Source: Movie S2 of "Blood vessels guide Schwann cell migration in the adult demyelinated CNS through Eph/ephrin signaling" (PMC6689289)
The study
The authors graft Schwann cells, the myelinating glia of peripheral nerves, into the spinal cord of adult mice about 4 mm from a lysolecithin-induced demyelinating lesion, and study how the cells behave in the central nervous system.

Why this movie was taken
To watch grafted cells live in explanted spinal cord, about 36 h to 2 days after grafting. Green: GFP-expressing grafted Schwann cells. Red: host blood vessels labelled by rhodamine-lectin injected into the heart. Single panel; confocal maximum projections of stacks about 60 µm deep (2 µm steps). The methods give one stack every 15 min for 12 h, with intermittent refocusing; the results text says 20 h. No clock is printed. The white arrowhead marks a cell the authors follow; the asterisk marks another Schwann cell for comparison. Scale bar 100 µm.

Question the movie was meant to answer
How do individual grafted Schwann cells move over time, relative to each other and to the blood vessels?

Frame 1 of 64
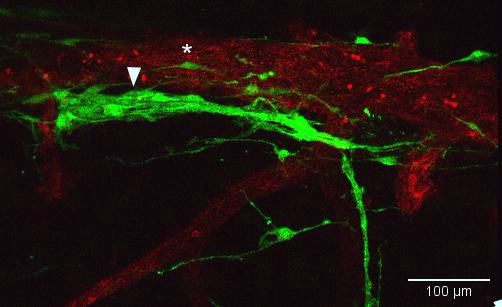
Grafted Schwann cells are sitting in adult spinal cord, a tissue they do not normally occupy. In peripheral nerve they ensheath axons within a basal lamina; in the CNS, other work shows that astrocytes and central myelin hinder their migration. In the healing nerve bridge, where they use vessels as tracks, laminin was found only around the vessels (PMC4553238). The experiment asks whether these cells travel singly or together, and whether vessels serve as their route. Lectin marks the vessel lining, but axons, astrocytes and matrix are unlabelled, so other guides could go unseen.

About two days or less after grafting, the cells have already organised themselves in two ways. Many are packed into a cord of parallel, elongated cells running along the edge of a wide vessel, possibly a vein, with a thin strand leaving it beside a faint, parallel lectin-positive branch. The arrowhead cell lies in this cord. Others are separate: the asterisk cell, over the wide vessel, has the slender bipolar form typical of motile Schwann cells, while another, spanning largely unlabelled tissue near an oblique branch, is multipolar, with two long arms and a shorter process. This alignment suggests guidance by the vessel and by neighbouring cells, but a projection through 60 µm cannot prove contact, and one frame cannot show movement.

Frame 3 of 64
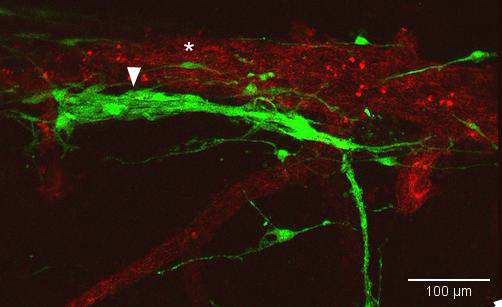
The grafted Schwann cells hold their positions over these two intervals, about half an hour at the stated 15-minute spacing. The cord stays packed along the vessel edge, the arrowhead cell remains within it, and the asterisk cell shifts by no more than a few micrometres, too little to call migration. Fine process tips, including those at the cord end near the side vessel, change slightly, perhaps through actin-driven probing, but no cell body clearly follows. Any translocation is therefore slow or intermittent on this timescale, as expected for cells held by adhesions to matrix and to one another.

The fastest change belongs to the host: some of the small, compact lectin-positive bodies over the wide vessel appear, fade or shift by several micrometres between frames, while others, nearly half, stay within about 3 µm and the vessel outline stays put. They may be leukocytes or macrophages that bound or took up lectin, or loose blood cells and lectin clumps in the lumen. Moving and stationary bodies lie side by side, which argues against bulk flow but does not show active crawling.

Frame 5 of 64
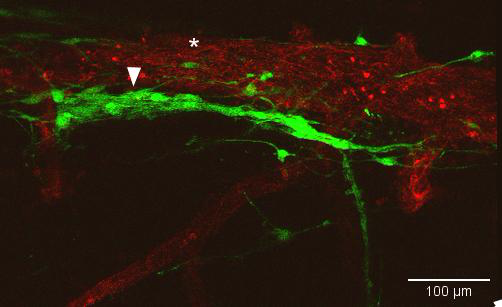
The grafted Schwann cells remain anchored through another half hour or so. The cord keeps its course along the vessel edge, with the bright cell bodies near the arrowhead in nearly the same places. The asterisk cell also stays put over the wide vessel, although its long processes have become hard to see and it looks more compact.

That need not mean retraction. The cell spanning unlabelled tissue, the side strand and the trailing process of the small cell below the cord all dim along fixed paths over the same interval, while the cord stays bright. A shift in the imaged depth explains this better than several cells losing GFP or withdrawing processes together, so apparent process loss here is not evidence of motility.

Among the small lectin-positive bodies over the vessel, some still hold their places while others shift by several micrometres per interval, more than any Schwann cell body does. Schwann cell translocation, if it is under way, remains too slow or intermittent to detect in about an hour.

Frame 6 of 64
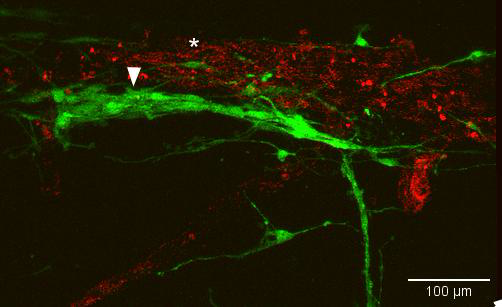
The grafted Schwann cells have kept their long processes, which supports the earlier reading that the dimming came from a change in imaged depth. The cell spanning unlabelled tissue shows both arms again, ending where they did before, around a body that has barely moved. The side strand and the trailing process of the small cell below the cord also return along their old paths. Regrowth of so many processes at once in about 15 minutes is implausible; refocusing fits better, especially as lectin signal in the oblique vessel thins at the same time.

The clearer view shows the cord as separate parallel strands, consistent with elongated cells bundled together. Fine side processes appear too, one reaching from the strand toward the side vessel, but whether they are new or newly in focus is unclear. The same doubt applies to the cell over the vessel's far end, whose process now seems roughly 20 µm longer. No cell body has clearly translocated.

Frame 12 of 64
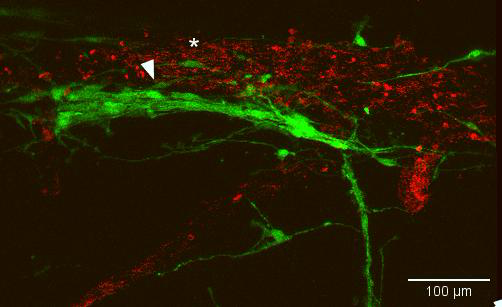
One grafted Schwann cell is probably now leaving the cord. A faint, elongated cell beneath the arrowhead emerges from the cord's vessel-facing edge and angles over the wide vessel, clearest in the second half of this interval. The authors' pointer advances about 25 µm in roughly 90 minutes, or 15-20 µm/h, if it tracks the cell faithfully; the dim body is hard to measure independently. The cord and asterisk cell barely move, arguing against tissue drift. Neighbours thus differ in motility, perhaps because this cell loosened its contacts with the others.

Elsewhere, Schwann cells probe without translocating. The cell over the vessel's far end extends its process roughly 25-30 µm further while its body stays put, and a thin process rises from the cord's tapered end. A cell on the vessel's outer margin pushes a broad process away from the vessel, and the cell spanning unlabelled tissue gains another short process toward the oblique vessel. Refocusing may add to all of these.

A lectin-positive body in the oblique vessel appears to advance about 60 µm, possibly a crawling leukocyte, if it is the same body throughout.

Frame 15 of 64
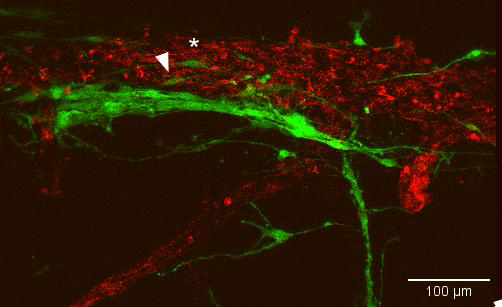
The arrowhead cell has detached from the cord and is migrating as a single Schwann cell over the wide vessel, which makes the earlier "probably leaving" firmer. Its own body can now be followed: a compact spindle with a gap between it and the cord, advancing about 17 µm in 45 minutes, roughly 20-25 µm/h, in similar steps each interval. It has turned to lie nearly parallel to the vessel, as expected if it follows the vessel wall, though the projection cannot prove contact. Actin-driven protrusion at the front and contraction of the rear probably power the advance, as in Schwann cells moving along endothelial tubules in culture (PMC4553238).

The asterisk cell, on the same vessel, shifts by only about 2 µm, so lying along a vessel is not enough to set a cell moving; its adhesion or polarity state probably matters too. The cord holds its form, and the far-end cell's process lengthens by only about 5 µm more.

In the oblique vessel, the advancing lectin-positive body moves about 12-15 µm, rounds up and then nearly stops, suggestive of a leukocyte pausing.

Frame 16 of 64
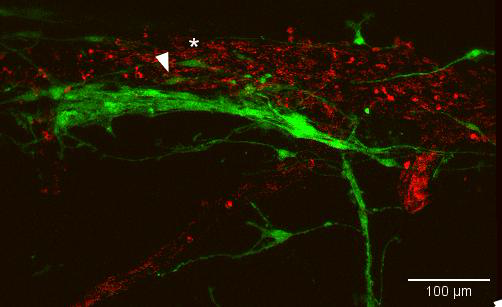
The arrowhead cell pauses in this interval. Its spindle body moves less than 1 µm, between the cord and the asterisk cell, which is also still, while a faint leading process reaches ahead of it along the vessel. A stop of about 15 minutes after a detectable advance fits stepwise movement, in which the front extends first and the body waits for the rear to contract.

The far-end cell's process stays at nearly the same length, its tip shifting only 2-3 µm, so its extension has almost ended for now. Diffuse lectin drops in both vessels in this single step, together with the dark tissue background, so this is a change in imaging and not a loss of vessel lining. At the cord's tapered end the side process still rises toward a strand over the vessel, with no clear cell body moving out along it.

The lectin-positive body in the oblique vessel shifts only about 4 µm, so its near-stop continues.

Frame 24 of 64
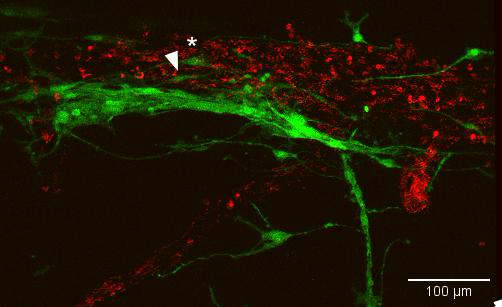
The arrowhead Schwann cell stays paused for nearly the whole interval, but its front does not. Its body creeps only about 3 µm in an hour and three-quarters, while a thin leading process grows along the vessel until it reaches roughly 30-40 µm ahead of the body. In the last 15 minutes the body starts forward, about 5 µm, into the path of that process. The front thus explores before the body follows, as Schwann cells do along endothelial tubules in culture, where actin-driven protrusion is followed by rear contraction (PMC4553238). The asterisk cell and cord remain essentially fixed.

The cell on the vessel's outer margin now holds a forked process away from the vessel, also without moving its body. At the cord's tapered end, the side process that reached up to a strand over the vessel shortens from roughly 27 to 16 µm, leaving a gap. Nearby processes stay sharp, so this is probably actin-based retraction after a failed or released contact.

Some lectin-positive bodies can be followed. One moves steadily about 50 µm from the side vessel toward the wide one, and a cluster travels about 40 µm along it, while others nearby stay still. That selectivity favours crawling leukocytes over bulk drift, though their identity is unproven.

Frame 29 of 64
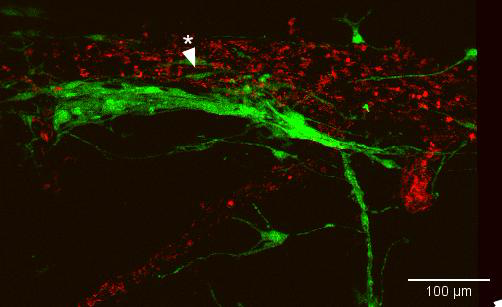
The arrowhead Schwann cell ends its stall and migrates again, now drawing level with the asterisk cell along the wide vessel. It advances about 5 µm in the first half hour, then about 18 µm over the next 45 minutes, moving in every interval. That pace, just over 20 µm/h while active, matches its earlier run, so the stall was a rest within sustained migration. Its body moves along the line already taken by the leading process and keeps its angle along the vessel.

The asterisk cell shifts only a few micrometres, slightly the other way, and stretches late in the interval. The two pass about 15-20 µm apart in projection, with no visible sign of adhering or stopping each other. The cord stays put.

At the cord's tapered end, the shortening side process is no longer seen, consistent with completed retraction. Beside the side vessel, another process appears to lengthen by roughly 20 µm and thin, perhaps exploring, although a depth change could contribute.

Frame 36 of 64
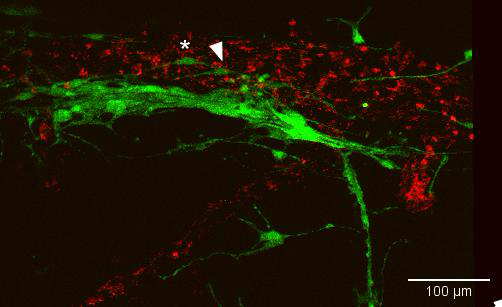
The arrowhead Schwann cell keeps migrating along the wide vessel and leaves the asterisk cell behind. Its body advances about 22-26 µm in roughly 75 minutes, near 20 µm/h, then rests for the last half hour. By the rest its body has shortened and its axis has swung toward the cord edge, with a thin process apparently reaching toward a cluster of compact Schwann cells; it may be testing contact there before the next step.

The asterisk cell drifts about 5-10 µm the opposite way while the cord stays put, so these neighbours probably choose direction individually rather than following one shared cue. Thin processes may still link them, and mutual repulsion is possible but unproven.

The process beside the side vessel is now shorter and thicker, consistent with a reversible probe, although depth could contribute.

In the oblique vessel, a lectin-positive body travels about 90 µm away from the wide vessel, slowing midway, which fits a crawling leukocyte.

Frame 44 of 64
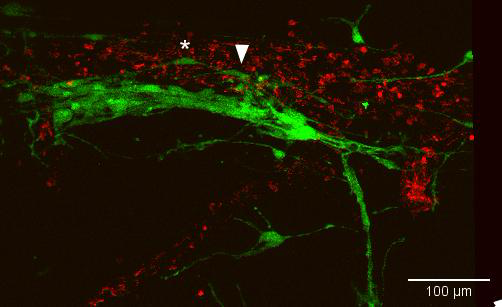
The arrowhead Schwann cell reaches the cluster of compact Schwann cells at the cord's vessel-facing edge. After resting, it advances roughly 20 µm, mostly in the middle hour, and then barely moves. Its body is stretched into a shallow arc, with its front overlapping the cluster and a thin process trailing toward the asterisk cell. This strengthens the idea that its earlier process was aimed at these cells. Having left the cord, it may be re-engaging other Schwann cells, perhaps through N-cadherin, although in culture that molecule supports repulsion between Schwann cells as well as adhesion (PMC11052573); projected overlap cannot prove contact.

The asterisk cell stays put and the cord keeps its place, but one rounded Schwann cell on the cord's vessel-facing edge slides about 15 µm the opposite way, at under 10 µm/h. Cells can therefore move individually even while still attached to the cord.

Beside the side vessel, the process is thinner and longer again, consistent with repeated probing, although depth could contribute.

A lectin-positive body in the oblique vessel turns back by roughly 30 µm, then leaves it and travels about 50 µm in an hour. Its exit follows a faint side branch that carried lectin in the first frames, so it is probably inside or along a small vessel. Reversal followed by a turn into a branch fits a crawling leukocyte better than drift, but fluid shifts in the lumen are not excluded.

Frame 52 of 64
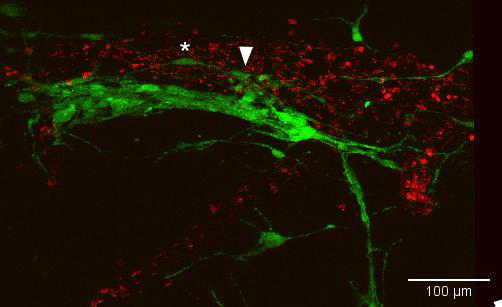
The arrowhead Schwann cell has effectively stopped among the clustered cells at the cord's edge. It advances only about 5 µm in two hours: its rear draws in while its front stays where it was, so the arc shortens into a compact body. Its earlier pauses ended in new runs, so this could be another rest. Stronger adhesion to neighbouring Schwann cells is a plausible cause, but overlap prevents confirmation. The asterisk cell stays put too, so sharing the vessel still does not set a common pace.

Meanwhile, the cord's tapered end probes: late in the interval a thin process rises roughly 20 µm toward the wide vessel, while the cell bodies behind it scarcely move. The process beside the side vessel is again shorter and thicker, fitting repeated actin-based extension and retraction, although depth may contribute.

Near the branching strand, a lectin-positive body appears and moves about 110 µm in 45 minutes, toward the oblique vessel's junction with the wide one. Its path runs along the faint lectin-positive branch seen beside the strand in the first frames, so it is probably travelling in or along a small vessel. It is several times faster than any Schwann cell, consistent with a leukocyte.

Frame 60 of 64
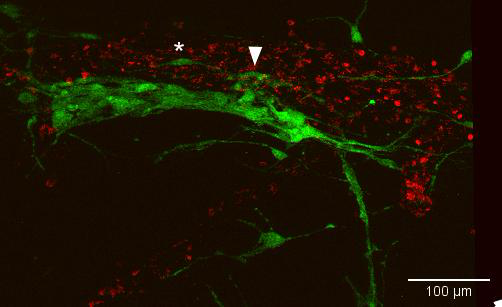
The arrowhead Schwann cell moves on, so its near-stop among the clustered cells was another rest and not a lasting arrest. It advances roughly 10-12 µm in two hours, in two short spells separated by a pause. By the end its body is drawn out into an arc over the cluster's vessel-facing side, with its front overlapping a compact Schwann cell that has occupied that spot throughout. The cell may be pulling itself across its neighbours' surfaces, with their adhesion slowing it without holding it, though projected overlap leaves contact unproven.

The asterisk cell shifts about 5 µm the opposite way with its processes still extended, while the cord stays in place, again favouring individual control of direction.

At the cord's tapered end, the rising process lengthens by roughly 20 µm and its tip now nears a thin process that the cell at the vessel's far margin holds over the vessel. This is a new site, well away from the side process that withdrew earlier. Renewed probing is likely, although fading of other fine processes shows that depth also changed.

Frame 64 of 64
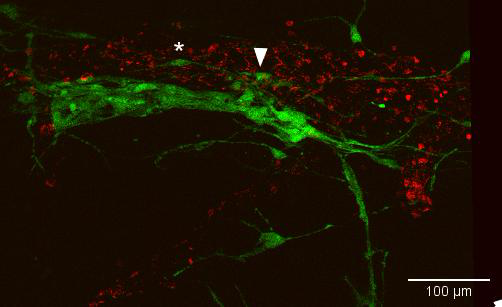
The arrowhead Schwann cell is probably still advancing as the movie ends, but it can no longer be separated from a neighbour. Its arc over the cluster thins and fades while GFP signal builds at its front, on a compact Schwann cell that has sat there throughout. The moving cell has probably drawn its rear in and come to lie on or beside that cell; dimming or a depth change could contribute, and the last step of about 6 µm is the authors' pointer only. From its emergence to this overlap the cell covered about 110-115 µm in roughly 12 hours at the stated spacing, in bursts separated by rests.

The asterisk cell drifts a further 3 µm in the opposite direction and the cord stays fixed, so direction and pace seem set cell by cell even along one vessel.

At the tapered end, the rising process thickens and now looks continuous with the process over the vessel, probably a new contact, though projection overlap could mimic it. The side-vessel process is again shorter and thicker.

A tiny GFP-positive body over the vessel advances about 12 µm in an hour, trailing a thin tail. It may be a phagocyte carrying Schwann cell debris or a small motile fragment.

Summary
The grafted Schwann cells, about 36-48 h after grafting, form a cord along a wide vessel, with separate cells on and beside it. Times assume 15 min per frame (about 16 h); the paper's 12 h and 20 h would rescale the speeds.

For the first hour no cell body clearly moves. Between about 1.3 and 3.5 h the arrowhead cell leaves the cord. It then rests for about 2 h while a thin leading process grows 30-40 µm ahead of it, travels along the vessel at about 20 µm/h in bursts, draws level with the asterisk cell near 7 h, and reaches clustered Schwann cells by about 11 h. It slows there but continues, until it overlaps a resident cell and cannot be told apart. It covers about 110-115 µm after emerging, or roughly 140 µm if the authors' pointer is trusted for its exit. The cord barely moves as a whole, and the asterisk cell ends about 12 µm the other way.

Processes lengthen and shorten while their cell bodies stay put. The likely mechanism is actin-based protrusion followed by rear contraction, as Schwann cells use along endothelial tubules in culture, where loss of beta1 integrin or talin did not slow them (PMC4553238). Cell-cell adhesion may restrain cord cells; none of these molecules is labelled.

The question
Partly answered. Schwann cells move individually and intermittently: the arrowhead cell separates from the cord (frames 12-15), stalls (15-23) and resumes (24-34), passes the asterisk cell (29-36), and reaches and works across the cluster (44-62). The asterisk cell drifts slightly the opposite way late in the movie, and one cord cell slides about 15 µm the opposite way along the cord edge (36-44), so neighbours share neither speed nor direction.

The arrowhead path stays over the vessel throughout, consistent with vascular guidance, which is established for Schwann cells in the nerve bridge (PMC4553238). However, the projection cannot prove contact, and only one cell clearly migrates far. In the companion movie many grafted cells leave a dense strand and spread over a vessel, so the quiet cord here is not the rule. The cell spanning unlabelled tissue hardly moves, but is a single comparison. Whether vessels are required, or neighbours repel, remains open.

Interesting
1. The arrowhead cell slows among other Schwann cells (frames 44-60) without stopping for good. Homotypic adhesion may brake migration. Moderate confidence in the slowing, low in the cause, since it also rested for 2 h away from them, and N-cadherin can drive repulsion as well as adhesion (PMC11052573). Test: track many cells with and without N-cadherin blockade, in thin optical sections.

2. Processes extend well before, or without, body movement. The arrowhead cell's leading process lengthens during its stall (frames 16-22) and the body then follows it. The cell on the vessel's outer margin extends forked processes away from the vessel (frames 6-44) while its body stays nearly fixed, and the cord's tapered end appears to make a new link with another cell's process (60-64). Moderate confidence, because focus changed. Test: membrane and actin reporters in deeper, faster stacks.

3. Some compact lectin-positive bodies move far faster than Schwann cells, and two of them follow faint side branches visible in the first frames (frames 40-44 and 49-52). They are probably leukocytes in or along small vessels. Moderate confidence in the routes, low in identity. The change from continuous vessel staining to scattered spots is not good evidence of shedding: it happens in one step at frame 6, largely reverses at frames 12-15 and returns at frame 16, with the tissue background stepping too, so it is mainly an imaging change on top of a slow fade. Test: CD45 and Iba1 labelling, an endothelial reporter, and ungrafted explants.

